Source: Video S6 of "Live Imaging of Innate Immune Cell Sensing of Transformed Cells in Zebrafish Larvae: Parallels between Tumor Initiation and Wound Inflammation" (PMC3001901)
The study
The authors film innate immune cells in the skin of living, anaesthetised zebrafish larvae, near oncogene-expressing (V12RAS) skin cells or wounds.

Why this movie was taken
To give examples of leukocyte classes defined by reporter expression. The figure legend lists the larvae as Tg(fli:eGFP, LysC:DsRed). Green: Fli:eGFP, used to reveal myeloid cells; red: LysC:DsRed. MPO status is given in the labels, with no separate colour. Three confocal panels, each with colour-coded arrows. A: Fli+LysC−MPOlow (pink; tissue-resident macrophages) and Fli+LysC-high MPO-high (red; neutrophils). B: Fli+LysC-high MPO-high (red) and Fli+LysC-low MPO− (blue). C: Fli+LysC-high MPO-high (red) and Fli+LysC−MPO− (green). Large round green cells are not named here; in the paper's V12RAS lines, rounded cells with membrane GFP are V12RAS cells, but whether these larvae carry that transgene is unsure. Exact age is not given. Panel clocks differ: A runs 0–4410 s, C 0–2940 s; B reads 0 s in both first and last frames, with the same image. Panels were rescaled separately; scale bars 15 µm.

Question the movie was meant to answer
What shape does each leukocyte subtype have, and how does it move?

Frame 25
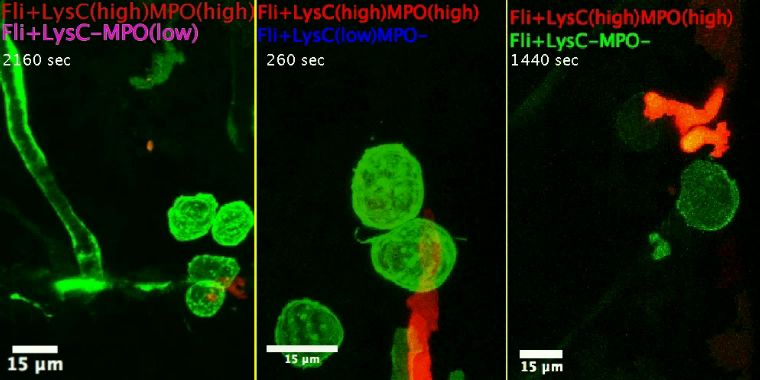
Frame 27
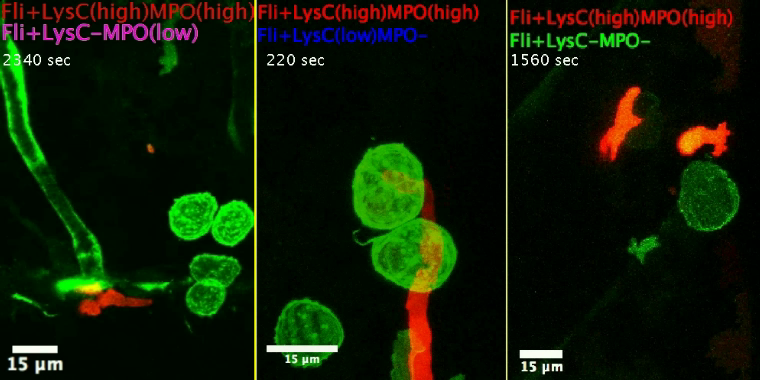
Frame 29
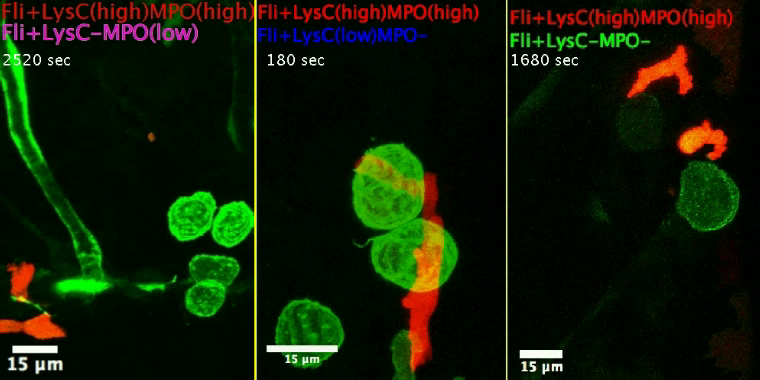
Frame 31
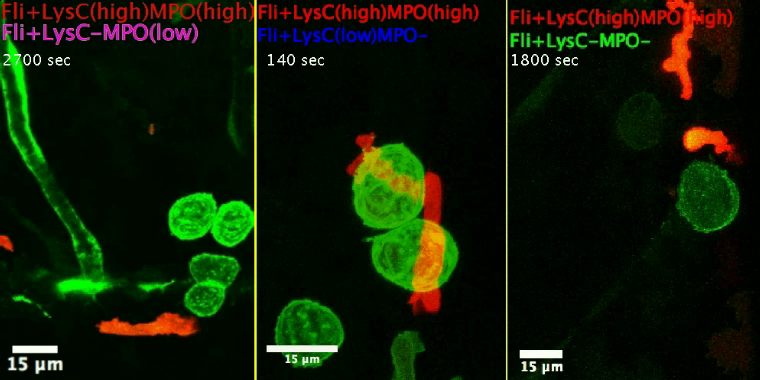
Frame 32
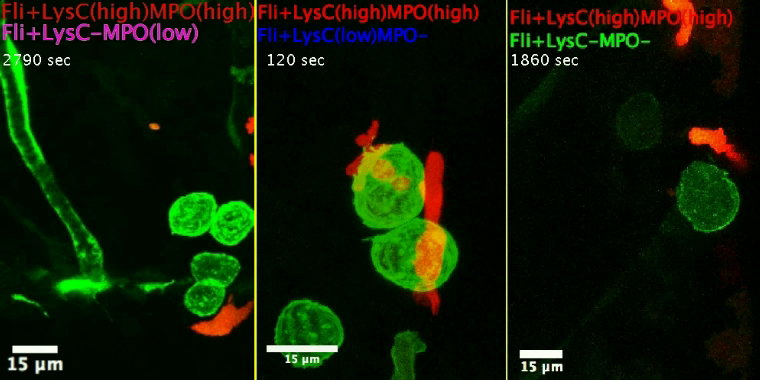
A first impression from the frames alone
Contact site keeps fine GFP-positive projections long after the thread forms. Seen: the rim is smooth early. A thin arc rises from it as the neutrophil shifts away (about frames 20-22), and short stubs or spikes stay at the same place through many later frames to the end, about 1700 s. Inference: a passively pulled membrane tether would be expected to recoil in seconds to minutes, so persistence favours a supported protrusion, an adhesive remnant or a lasting local change in the round cell. The study describes tethers, but this long-lived mark at a former contact site goes beyond the notes' pulled-membrane reading.

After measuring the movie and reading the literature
A lasting stub where a thread shrank back
On one round skin cell, a thin thread apparently drawn out by a small departing white blood cell shortened within minutes and left a stub for at least 28 minutes, but a similar cell grew such a thread with no labelled white cell beside it.

What cannot be tested comes first. Both the round cells and the small leukocytes are green, there is no actin label, and contact before filming is unknown. One control could be run, and it went against a contact-specific reading.

The observation holds. On the bright round cell of panel C, a faint bent stub, roughly 2-4 µm high, stays at the upper rim from about frame 22 to 50 (1680 s), with gaps where the neutrophil covers it. Of 69 testable rim positions, only one keeps local contrast through frames 35-50, in 15 of 15 visible frames. It is joined to the rim and has little red. This is one stub on one cell.

Its origin differs from the note. A small green leukocyte emerges at this spot at frame 10 and leaves. At frame 14 a thread trails from its tail; at 15-17 the thread's outer end draws back; when the neutrophil shifts at 21-22, a free curled thread is uncovered on the bright cell; by 23 a stub remains. The thread spanned about 24 µm, so most of it recoiled within about seven minutes. That early and late threads are the same is inferred, because the neutrophil hides the base between them. Green leukocytes leaving this bright cell trail a thread in 2 of 2 departures; leaving the dim cell, in 0 of 2, where faint label may hide it.

Other evidence is mixed. In Video S9 a neutrophil thread ends as a stub for about six minutes, but a smaller stub preceded the contact, and the spikes from a macrophage thread are gone by the end. In panel B a round cell grows a filament from about 0.6 to 3-5 µm with no labelled leukocyte beside it, and in S8 a filament lengthens after the neutrophil has gone. Round cells therefore seem able to extend filaments without a visible pull. S5 and S7 are too coarse to decide.

The best reading is a leukocyte-drawn tether whose base remains (stub as residue about 0.55). The main rival is the cell's own filopodium (about 0.25). A lasting change caused by contact is not shown.

The paper reports such tethers and filopodia and shows tethers in Fig 5B,C; the passages read give no stub or lifetime. Macrophage-drawn airinemes and slow neutrophil tether recoil are close parallels. What is new is small: one stub lifetime and a thread behind a LysC-negative leukocyte. The deciding test is a leukocyte membrane label with an actin reporter in the round cell, comparing filament lifetimes at contacted and untouched rims.

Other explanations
1. The round cell's own filopodium, independent of or merely used by the leukocyte. For: panel B filament with no labelled leukocyte beside it; S8 filament lengthening after departure; S9 stub before contact; the paper reports filopodia from transformed cells. Against: in panel C, 1 of 69 bins persists, exactly where the thread was rooted; frame 1 is smooth though partly covered. Probability about 0.25.
2. Leukocyte remnant stuck to the rim (sling- or ENDS-like). For: both cells are green; shed neutrophil pieces round up in about 4 h. Against: joined to the rim, low red, which does not exclude a LysC-negative cell. About 0.12.
3. Neutrophil-drawn tether (first reader). For: the neutrophil sits there and its arm revisits at 17-34. Against: the thread already trails from the green cell at frame 14. About 0.05 to 0.1.
4. Kept up by repeated neutrophil visits. Against: it remains at 38-50 with the neutrophil on another face. Under 0.05 as sole cause.
5. Artefact. Against: fixed angle, no frozen frames. Under 0.03.

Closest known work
PMC3001901 (source; passages and Figs 4, 5 opened): nearest. Same tethers and filopodia of round cells; what is left as new is one stub's lifetime and a thread behind a LysC-negative small green leukocyte.
PMC7479939 (airineme review; passages opened): zebrafish skin macrophages drag filaments out of xanthoblasts, filaments retract; the lasting part is the vesicle on the target, not a stub on the source.
PMC8230032 (neutrophil tether biomechanics; passages opened): long tethers do not retract quickly, left-behind pieces last hours; leukocyte membrane under flow, not target-cell membrane.
PMC6746390 (conidia shuttling; passages opened): tethered leukocyte departures in zebrafish, between leukocytes.
PMC4764569 (airinemes; search abstract only, not opened): long pigment-cell projections.
PMC7226149 (review; opened only at 'tether' and 'protrusion'): reference-list hit only.

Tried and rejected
Stub-height thresholding: unstable, used only as a range. Thread path tracing: implausible at frames 21 and 50, not used. S9 apex series drops out when red overlaps or the image shifts. Detached speck and frozen frames: not supported. Neutrophil origin: rejected on timing. Control for filaments without a visible leukocyte: run, and went against contact specificity (panel B and S8). The panel B window contains red pixels from the upper cell's leukocyte at 0-40 s, so only 60 s onward counts as clear. Never-touched rims, actin and membrane origin: cannot be tested here.

